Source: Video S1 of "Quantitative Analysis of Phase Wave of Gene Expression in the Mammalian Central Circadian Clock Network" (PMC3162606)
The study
The authors culture coronal brain slices (300 µm thick) containing the paired suprachiasmatic nucleus (SCN), the master circadian clock, from 2-week-old Per2::dLuc transgenic rats. They image the light emitted, analyse the rhythm pixel by pixel and compare it with a model of coupled oscillators.

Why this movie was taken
It shows the rhythm over the right side of one cultured slice; no drug or other treatment is mentioned. A destabilised luciferase driven by the mouse Per2 promoter reports Per2 promoter activity. Left panel: bioluminescence (grey, brighter means more light). Middle: phase of each pixel's oscillation, colour scale 0 (red) through yellow, green and blue to 2π (purple). Right: oscillation amplitude, calculated using the peak and trough envelopes, colour scale 0 (blue) to 0.5 (red). Phase and amplitude are computed values, not direct images. Time runs from 30 to 136 h, with small hour counters below the maps. No scale bar; the frame interval and the meaning of black pixels are not stated.

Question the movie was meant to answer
How do the phase and amplitude of the reporter rhythm vary across the SCN slice and over time?

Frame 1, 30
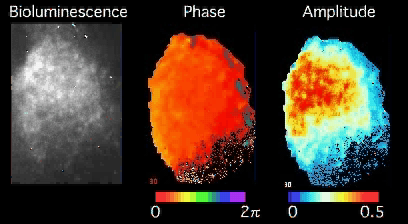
The SCN is a paired hypothalamic nucleus of many thousands of neurons, most of them known from other work to be individual clocks. In each, CLOCK–BMAL1 drives Per and Cry transcription, and PER and CRY proteins later repress it, giving a loop of about 24 h. Synaptic and peptide signals, notably VIP from the ventral core, couple the cells. Because the luciferase is short-lived, its light follows Per2 promoter activity up and down. With no treatment mentioned, the movie probes how the coupled network organises its own timing.

At 30 h the nucleus is transcribing Per2 strongly, most of all in the upper part near its inner edge, probably the dorsomedial shell if the slice is in the usual orientation. The cells there also swing most, with amplitudes near the top of the scale, while the outer and lower margins oscillate weakly. Phase is nearly uniform, so the population is well synchronised, but not perfectly: the presumed medial rim sits slightly further along the cycle than the lateral side, by perhaps a couple of hours if phase increases with time. The scattered lower-outer pixels probably reflect signal too weak for reliable phase. One frame cannot show whether expression is rising or falling.

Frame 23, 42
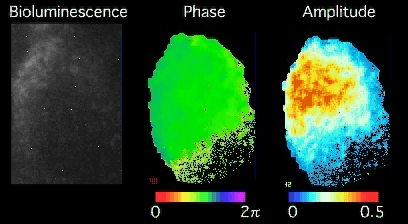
The SCN has shut Per2 transcription down almost together and is just starting the next cycle. Light drops steeply over the first six hours or so, then stays low. This fits PER and CRY building up and repressing CLOCK–BMAL1, with the short-lived luciferase soon following the promoter down, although neither repressor is imaged.

By 42 h the upper medial rim is glowing again while the rest of the nucleus is still near its trough. These presumed dorsomedial cells are therefore the first to escape repression, probably as their PER and CRY are degraded. Phase has advanced by about half a cycle in 12 h, confirming that it increases with time and matching a near-24 h period. The medial lead persists, with the lateral and lower margins trailing, so coupling seems to hold a stable order rather than identical timing. The rim cells may have intrinsically faster clocks, but this movie cannot show that.

Amplitude keeps its regional pattern but eases slightly in the strongest area, perhaps early damping in culture.

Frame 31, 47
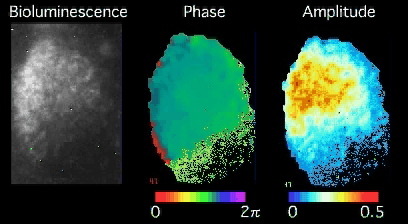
The SCN is climbing into its next Per2 cycle, and the medial cells lead. Within five hours, transcription strengthens along the inner margin, extends down it and recruits the upper central and lateral neurons, while the lower-outer region stays dim. CLOCK–BMAL1 is probably regaining its drive as repression lifts, earlier in medial than in lateral cells. This apparent wave need not be a signal travelling between cells, since coupled clocks holding staggered phases would look the same.

Phase advances throughout and keeps its medial-to-lateral order. Near the end, the lower medial edge, then a small upper spot, resets to 0, skipping the last part of the scale. Neurons are unlikely to skip that much of a cycle, so the calculation has probably scored an early peak and begun a new cycle there. This corrects my earlier emphasis: the lower medial edge may lead in phase, although the upper rim brightened first. It also makes map phase weak evidence for period.

Peak regional amplitude eases slightly again.

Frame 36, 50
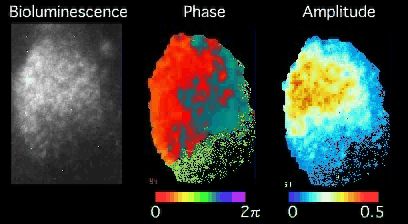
The SCN is reaching its Per2 crest, and the peak passes across the nucleus over three to four hours. Medial cells level off and dim slightly while central and lateral cells catch up, so light becomes more even. Along the medial margin, repressors are probably beginning to balance CLOCK–BMAL1 drive, with the lateral cells a few hours behind.

The reset to phase 0 follows the same order: it fills the inner margin, arches over the upper nucleus, then appears in the centre, leaving the lateral side still unreset. Its coincidence with the brightest light supports phase 0 marking the peak. In the centre, separate islands reset before the tissue around them, which fits locally staggered clocks better than a smooth travelling signal, though noisy peak detection on a broad crest could also make patches. In other rodent SCN slices, too, dorsomedial cells usually peak first.

Regional amplitude keeps its pattern and eases slightly, so this spread in timing comes with no obvious loss of rhythm.

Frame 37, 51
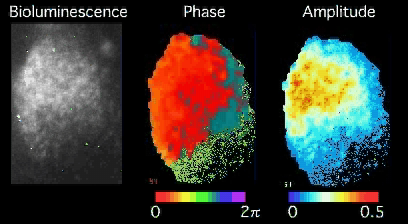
The central SCN neurons now reach their Per2 crest almost together. Within about an hour, the separate islands that had reset to phase 0 merge and most of the centre joins them, leaving mainly the lateral rim, a lower-lateral patch and a small spot on the upper edge unreset. Such rapid filling probably means that central cells differ little in timing, as expected if coupling holds them close, so no fast signal need be crossing the tissue. The inner margin meanwhile moves further past phase 0, keeping its lead.

The islands led their surroundings by only about an hour, so they are weaker evidence for locally staggered clocks than I suggested; noise on a broad crest could account for them. The lateral rim and upper spot may truly run late, but their low amplitude makes peak timing less certain.

Light and regional amplitude barely change, consistent with Per2 promoter activity being near its plateau.

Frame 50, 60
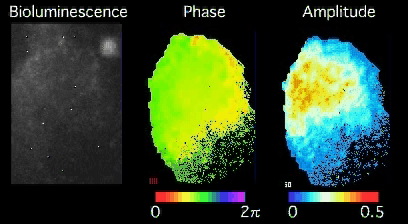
The SCN is switching Per2 transcription off again, in near-unison. Its central light holds for about two hours after 51 h, while medial light is already falling. The whole nucleus drops fastest between about 53 and 57 h and is close to its floor by 60 h, which fits accumulated PER and CRY (not imaged) silencing CLOCK–BMAL1 while existing luciferase decays.

The lateral rim passes phase 0 by about 53 h and the upper spot by about 54 h, so these cells peaked only a few hours after the medial margin. Medial cells still lead at 60 h, nearing mid-cycle. The raw dimming shows this order only weakly, and phase may be interpolated between peaks, so its smooth advance is not independent evidence. Regional amplitude barely eases, so local rhythms stay strong.

Just outside the nucleus, a round spot that had been faint since about 45 h brightens sharply between 56 and 58 h, as the SCN dims. It may be a cell cluster running out of phase, beyond SCN coupling, but one rise cannot establish a rhythm or exclude a non-circadian source.

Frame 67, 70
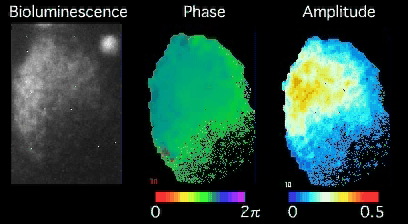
The SCN is entering its next Per2 cycle, and the medial cells again escape repression first. Transcription stays near its floor until about 63 h, when the upper medial rim begins to glow. Over the next few hours it strengthens down the inner margin, then rises in the upper centre by 70 h, with the lower-outer region still dim. Medial light turns up about 23 h after its previous trough, so this order has recurred after one cycle. That supports a stable phase arrangement held by coupling, with PER and CRY (not imaged) probably clearing earliest medially.

Phase keeps its medial lead, and a small patch at the lower medial edge seems to begin resetting at 70 h, again from well short of 2π. This repeated skip fits peak scoring better than a sudden change in the clocks. Peak regional amplitude eases again, probably through slow damping.

The round spot outside the nucleus brightens further, to a maximum at about 66–68 h, then begins to dim while the SCN is still rising. It is therefore out of step with the nucleus, though one rise and fall does not establish a rhythm.

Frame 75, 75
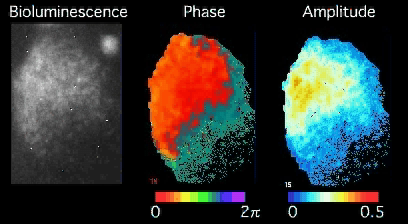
The SCN is passing through its next Per2 crest, again from the medial margin outward. Medial cells hold their light and then dim slightly while the centre and upper lateral part catch up, so by 75 h expression is more even. PER and CRY (not imaged) are probably already restraining the promoter medially while more lateral cells are still climbing.

Phase 0 appears along the inner margin at about 71 h, arches over the upper nucleus, then fills most of the centre by 75 h as a ragged but largely continuous front. The order and map at 51 h were very similar, so the pattern has returned after about 24 h, as expected if coupling holds a stable gradient of timing. The late upper-edge spot recurs too, so it is more likely a truly late group than noise, whereas the central islands do not clearly return.

Strongest regional amplitude eases again, consistent with slow damping without loss of order.

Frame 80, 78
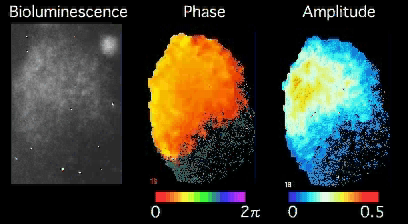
The SCN is leaving its Per2 crest and beginning to shut transcription down, with its latest cells just past their peak. Medial light fades first, and the centre and upper lateral cells, which crested about two hours later, now dim too, consistent with PER and CRY (not imaged) taking over repression in the same staggered order.

At about 77 h the whole field brightens abruptly, empty areas outside the nucleus included. Neurons did not do this; stray light or the detector is the likelier source, and it makes the dim margins seem to hold on.

The upper-edge group and the lateral rim are scored as reaching phase 0 by about 77 h, some six hours after the inner margin. Allowing for the added background, their light crests nearer 74–75 h, so the true spread is probably about two to four hours, as in the previous cycle, consistent with coupling that holds the lags.

The lower-outer region fails to reset, and many of its pixels vanish from both maps. Its rhythm may be too weak to score against the extra light, which need not mean its clocks have stopped.

The outside spot stays bright as the SCN dims, so it does not simply follow the nucleus.

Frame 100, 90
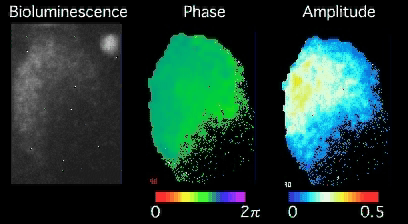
The SCN completes another Per2 shut-off, and its medial cells then restart transcription while the centre and lateral side stay silent. Light falls fastest just after 78 h, helped slightly by the fading of the stray light, and bottoms out medially around 84 to 85 h and in the centre near 87 h, as expected if PER and CRY (not imaged) silence CLOCK–BMAL1. The upper medial rim then glows faintly, and by 90 h activity runs down the inner margin and begins arching over the upper nucleus. This third medial-first rise comes about 23 h after the last, so the ordering looks like a lasting property of the coupled network.

Phase advances to about mid-cycle with the medial lead intact. Its smoothing may reflect interpolation rather than tighter synchrony. Strongest amplitude eases again, consistent with slow damping, and most lower-outer pixels remain unscored.

The outside spot climbs to a second, smaller maximum near 88 h, around the SCN's trough and about 21 h after its maximum at 66–68 h. A weak daily rhythm out of step with the nucleus is possible, but two unequal rises cannot establish one.

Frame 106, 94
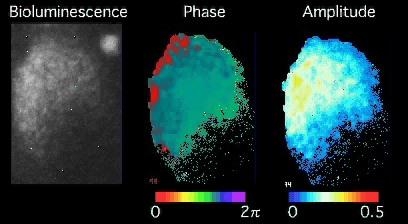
The SCN is climbing into its fourth Per2 crest of the movie, and its medial edge is the first tissue scored as peaking. Over four hours, transcription strengthens down the inner margin and recruits the upper central and upper lateral cells, while the lower-outer region stays dim. CLOCK–BMAL1 is probably regaining its drive there, a few hours behind the medial cells.

Phase 0 appears at about 93 h in patches along the upper inner rim, midway down the margin and at the lower medial edge, roughly 23 h after the previous resets began. The near-24 h ordering therefore recurs again, consistent with coupling that preserves staggered timing. The upper and middle patches appear together with the lower edge and are larger, so my suggestion that the lower medial edge leads is not reliable. The patchiness could reflect local differences or noisy peak scoring, and these cells again jump from well short of 2π.

Regional amplitude barely changes, so recruitment proceeds without obvious further damping.

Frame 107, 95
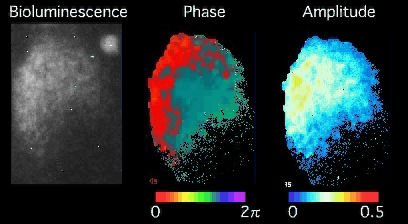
The medial SCN cells reach their Per2 crest almost together, and cells arching over the upper nucleus begin to join them. Within an hour, phase 0 spreads from the separate patches to nearly the whole inner margin, then continues as a broken arc toward the upper lateral side. The patches led their neighbours by an hour or less, so their separation says little about distinct local clocks. Light barely changes, as expected on a broad crest where CLOCK–BMAL1 drive and repression (neither imaged) nearly balance and small timing differences or noise could make the arc ragged.

The centre and lateral rim have not yet reset. The order is therefore not simply medial to lateral: upper cells well out to the side precede the centre, as in earlier cycles. This could reflect the dorsal shell leading the core, as reported in other rodent SCN slices, but no cell-type marker tests that here. Regional amplitude is essentially unchanged.

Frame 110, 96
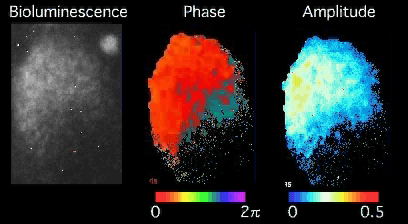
The central SCN cells now reach their Per2 crest, following the medial margin and upper arch by about one to two hours. Phase 0 completes the upper arch, then closes in on the centre from the inner and upper sides together, leaving mainly a lower-lateral patch and part of the lateral rim unreset. The medial cells have moved slightly past phase 0, while light stays near its plateau, probably because PER and CRY (not imaged) are only beginning to outweigh CLOCK–BMAL1 drive.

A front converging from two sides fits a curved gradient of timing better than a simple medial-to-lateral sweep. Its rapid filling needs no travelling signal, since similarly timed cells on a broad crest would be scored as peaking in quick succession. The centre last filled like this at 75 h, so the order persists.

The upper-edge group has now mostly reset alongside its neighbours, and its light crests within about an hour of theirs, so its delay has become small. Regional amplitude is unchanged.

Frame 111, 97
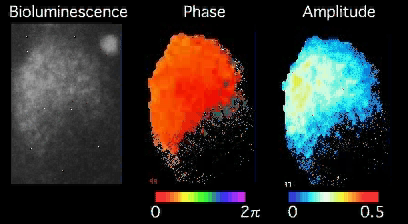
The SCN's last scored cells now reach their Per2 crest, so nearly the whole measurable nucleus has entered the new cycle. Within about an hour, the lower-lateral patch and most of the lateral rim pass phase 0, leaving only fragments along the lower-lateral border. The medial and upper margins have moved further on, and the centre toward the lower-lateral side is now the least advanced, which strengthens the case for a curved gradient of timing.

These cells follow the first medial resets by about four hours, against roughly six in the previous cycle's phase map. That earlier figure was probably stretched by the brightening of the whole field at 77 h. Allowing for it, lateral light trailed medial light by about two to four hours in both cycles, so coupling seems to hold the lags rather than tighten them.

Light stays near its plateau and regional amplitude is essentially unchanged, so any fall in transcription as PER and CRY (not imaged) take hold is still slight.

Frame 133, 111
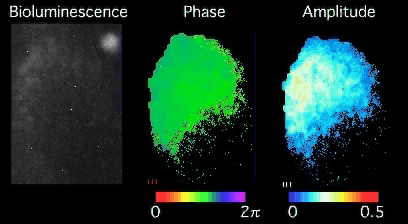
The SCN completes another Per2 shut-off, and its medial cells are the first to restart transcription. Light fades first along the inner margin, while small central and lateral clusters hold on a few hours longer. It then falls close to its floor by about 107 h, consistent with PER and CRY (not imaged) silencing CLOCK–BMAL1 in the staggered order of the peaks. By 111 h the upper medial rim has just begun to brighten and activity is starting down the inner margin, while the centre and lateral side stay dim. Medial light turns up about 23 h after its last trough, the fourth such medial-first rise.

The last lower-lateral fragments pass phase 0 by about 100 h. The centre and lower-lateral side lag at first, supporting a curved gradient, but by 111 h the map looks more simply medial-to-lateral. Interpolation between peaks could cause that shift, so it need not mean the clocks rearranged.

Strongest regional amplitude eases again, as slow damping would produce. The outside spot stays bright throughout, unlike the SCN.

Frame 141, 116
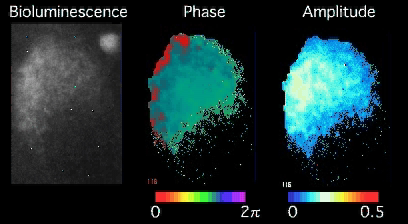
The SCN is climbing into its fifth Per2 crest of the movie, and its medial edge is again the first tissue scored as peaking. Over five hours, transcription strengthens all along the inner margin and recruits upper and central cells, while the lower-outer region stays dim. This fits CLOCK–BMAL1 regaining its drive as PER and CRY (not imaged) clear, earliest medially.

Phase 0 appears by 116 h along the upper inner rim and at the top of the nucleus, with smaller patches down the medial margin, about 23 h after the previous resets began. The tissue not yet reset is most advanced medially and along the top, and least advanced in the centre and lower-lateral side. The curved gradient has therefore returned, so its straighter form at 111 h was probably not a lasting rearrangement of the clocks.

Strongest regional amplitude eases slightly, and medial light crests about a fifth lower than in the previous cycle. The staggered order thus persists while the measured rhythm keeps weakening.

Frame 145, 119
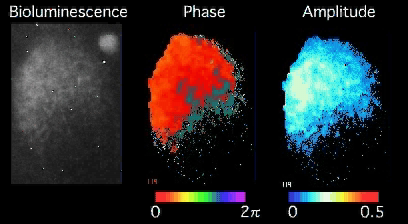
The SCN is passing through its fifth Per2 crest, with the medial and upper cells peaking before the centre. Within about three hours phase 0 fills the inner margin, forms a broken arc toward the upper lateral side, then closes on the centre from both, leaving mainly a lower-lateral band unreset. The centre filled this way at 96 h, so the curved order has returned after about 23 h, as expected if coupling maintains the lags.

Medial light dims slightly while the upper and central tissue holds, making expression more even. PER and CRY (not imaged) are probably beginning to restrain the promoter in the leading cells first.

A small upper-edge group again lags its neighbours, by about an hour in its light, so its small delay recurs, though its weak rhythm makes timing uncertain.

Strongest regional amplitude eases slightly, and pixels thin out along the lower border, consistent with slow damping where the rhythm is already weak.

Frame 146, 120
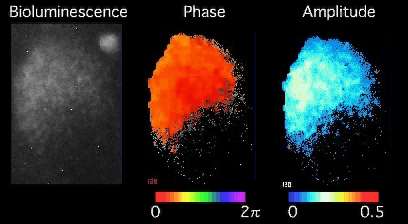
The last measurable SCN cells now reach their Per2 crest, so almost the whole scored nucleus has entered the new cycle. Within about an hour, the remaining central islands, most of the lower-lateral band and the small upper-edge group pass phase 0, while medial and upper cells move further on. The centre and lower-lateral side are left least advanced, as at 97 h, so the curved gradient of timing has returned after about 23 h.

These cells follow the first resets by about four hours, as in the last cycle, so the lags show no further narrowing. Part of the lower-lateral band loses its pixels instead of resetting, and the amplitude map thins there too. The measured spread may therefore miss the weakest, latest cells, whose clocks could still be running.

Light stays near its plateau and regional amplitude barely changes, so repression by PER and CRY (not imaged) has probably not yet gained much ground.

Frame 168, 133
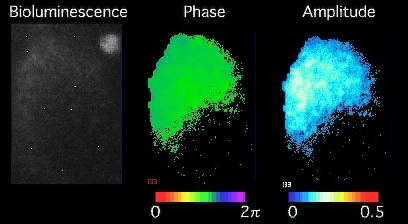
The SCN completes its fifth Per2 shut-off in the movie, and its upper medial cells are again the first to restart. Expression falls fastest over the first six hours and is close to its floor by about 129 h, as expected if PER and CRY (not imaged) silence CLOCK–BMAL1. Soon afterwards the upper medial rim glows faintly, and by 133 h activity is starting down the inner margin while the centre and lateral side stay dark. This comes about 22 h after the similar stage at 111 h, so the order has survived five troughs without treatment.

Phase advances to about mid-cycle, with medial cells ahead and the centre toward the lower-lateral side behind. Only about half of the lower-lateral band is scored in the new cycle by about 123 h, and the rest stays unscored. Some of those cells were therefore just late in resetting, while the rhythm of others is probably now too weak to measure.

Strongest amplitude eases slightly, consistent with slow damping. The outside spot stays bright throughout the SCN's trough.

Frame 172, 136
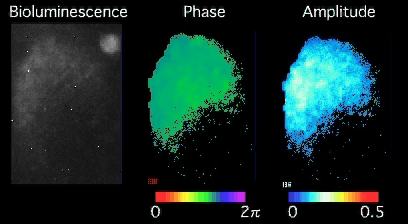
The SCN is starting its sixth Per2 rise of the movie, with the medial cells leading again. Over three hours, transcription strengthens down the inner margin and begins arching over the upper nucleus, while the centre and lower-outer region stay dim. CLOCK–BMAL1 is probably escaping repression by PER and CRY (not imaged) earliest medially.

Phase moves past mid-cycle, most advanced along the medial and upper margins and least from the centre toward the lower-lateral side. The small upper-edge group also trails its neighbours, which favours real lateness, though phase between peaks may be interpolated. The movie ends before this crest, so its peak order cannot be checked.

Regional amplitude is nearly unchanged over this interval, but in the upper medial area it is about 0.15, against nearly 0.4 at 30 h. Individual clocks may be weakening, cells within a pixel may be drifting apart, or the reporter signal may be declining. Medial light has fallen at trough as well as crest, so lost signal probably contributes. Even so, the order of timing persists, as stable coupling would predict.

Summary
The SCN is a network of coupled neuronal clocks. In each, CLOCK–BMAL1 drives Per2 and PER/CRY later repress it; only Per2 promoter activity is reported here. The untreated slice starts bright at 30 h, dims toward a trough, and then passes four more crests, near 48–53, 72–75, 94–98 and 117–120 h. Between them expression falls close to its floor, and by 136 h a sixth rise is under way. Medial crests and troughs recur about every 23 h.

Each rise begins in the upper medial rim and runs down the inner margin. Peak timing then passes over the upper nucleus, into the centre, and last to the lateral and lower-lateral cells. The order persists while amplitude in the strongest area falls to about 40% of its starting value, so damping does not abolish it. Coupling probably holds these lags, although the movie never perturbs it; in mouse SCN slices, blocking action potentials gradually breaks such order into out-of-phase domains (PMC4759822). Staggered clocks would look like a wave without any signal crossing the tissue.

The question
The movie answers this clearly as description, but not as mechanism. Phase varies in a stable, curved gradient: medial and upper cells lead, and the centre and lower-lateral side trail. In the light itself, the centre crests two to three hours after the medial margin and the lateral cells about two to four hours after it, with at most slight narrowing over the cycles. The phase map spreads wider, over six to seven hours, in the first two full cycles and about four later. Some of the second cycle's spread is probably false: at 77 h the whole field, empty areas included, brightens abruptly, which would delay scored peaks in dim tissue. Amplitude is highest in the upper medial and central tissue and low along the outer and lower margins. In the upper medial area it falls from nearly 0.4 at 30 h to about 0.15 at 136 h (compare 30, 60, 94, 111 and 136 h). Phase between peaks may be interpolated, and the skipped end of each cycle limits exact timing.

Why the medial cells lead is not shown. In other coronal rat slices, a small dorsomedial region has a shorter period than the rest, and a wave runs outward from it (work described in PMC9578605). In this slice all measured regions keep nearly the same period.

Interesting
The strongest rhythm retreats toward the medial margin. At 30 h the upper centre swings almost as much as the medial tissue; by 94 h its amplitude is about a third lower, and scored pixels drop out from the lower-outer side, mostly in steps around the later crests. Medial light falls at both crest and trough, which suggests some overall loss of signal. In the centre the crest halves while the trough barely moves. Central and lateral cells may damp faster or lose synchrony within pixels. Luciferin level alone altered apparent amplitude in fibroblasts but not in SCN (PMC5117186), so its depletion is not an obvious explanation. Single-cell imaging with a constant reporter as control could separate these.

A small upper-edge group trails its neighbours, by about three hours near 53 h and about one hour in later cycles. It may be a distinct or weakly coupled cell population. I am moderately unsure, since its rhythm is weak. Replicate slices with cell-type staining afterwards, and VIP-receptor blockade, would test it.

A round spot outside the nucleus, absent at 30 h, is faint from about 45 h, brightens sharply at 56–58 h and peaks at 66–68 h. A smaller maximum follows near 88 h, then it stays bright through SCN crests and troughs. At about an eighth of the nucleus's width it is probably too large for one in-focus neuron. A weak daily rhythm is possible but unproven; it could be reporter-expressing cells outside SCN control, or an artefact. Longer recording, luciferin withdrawal and histology would help.

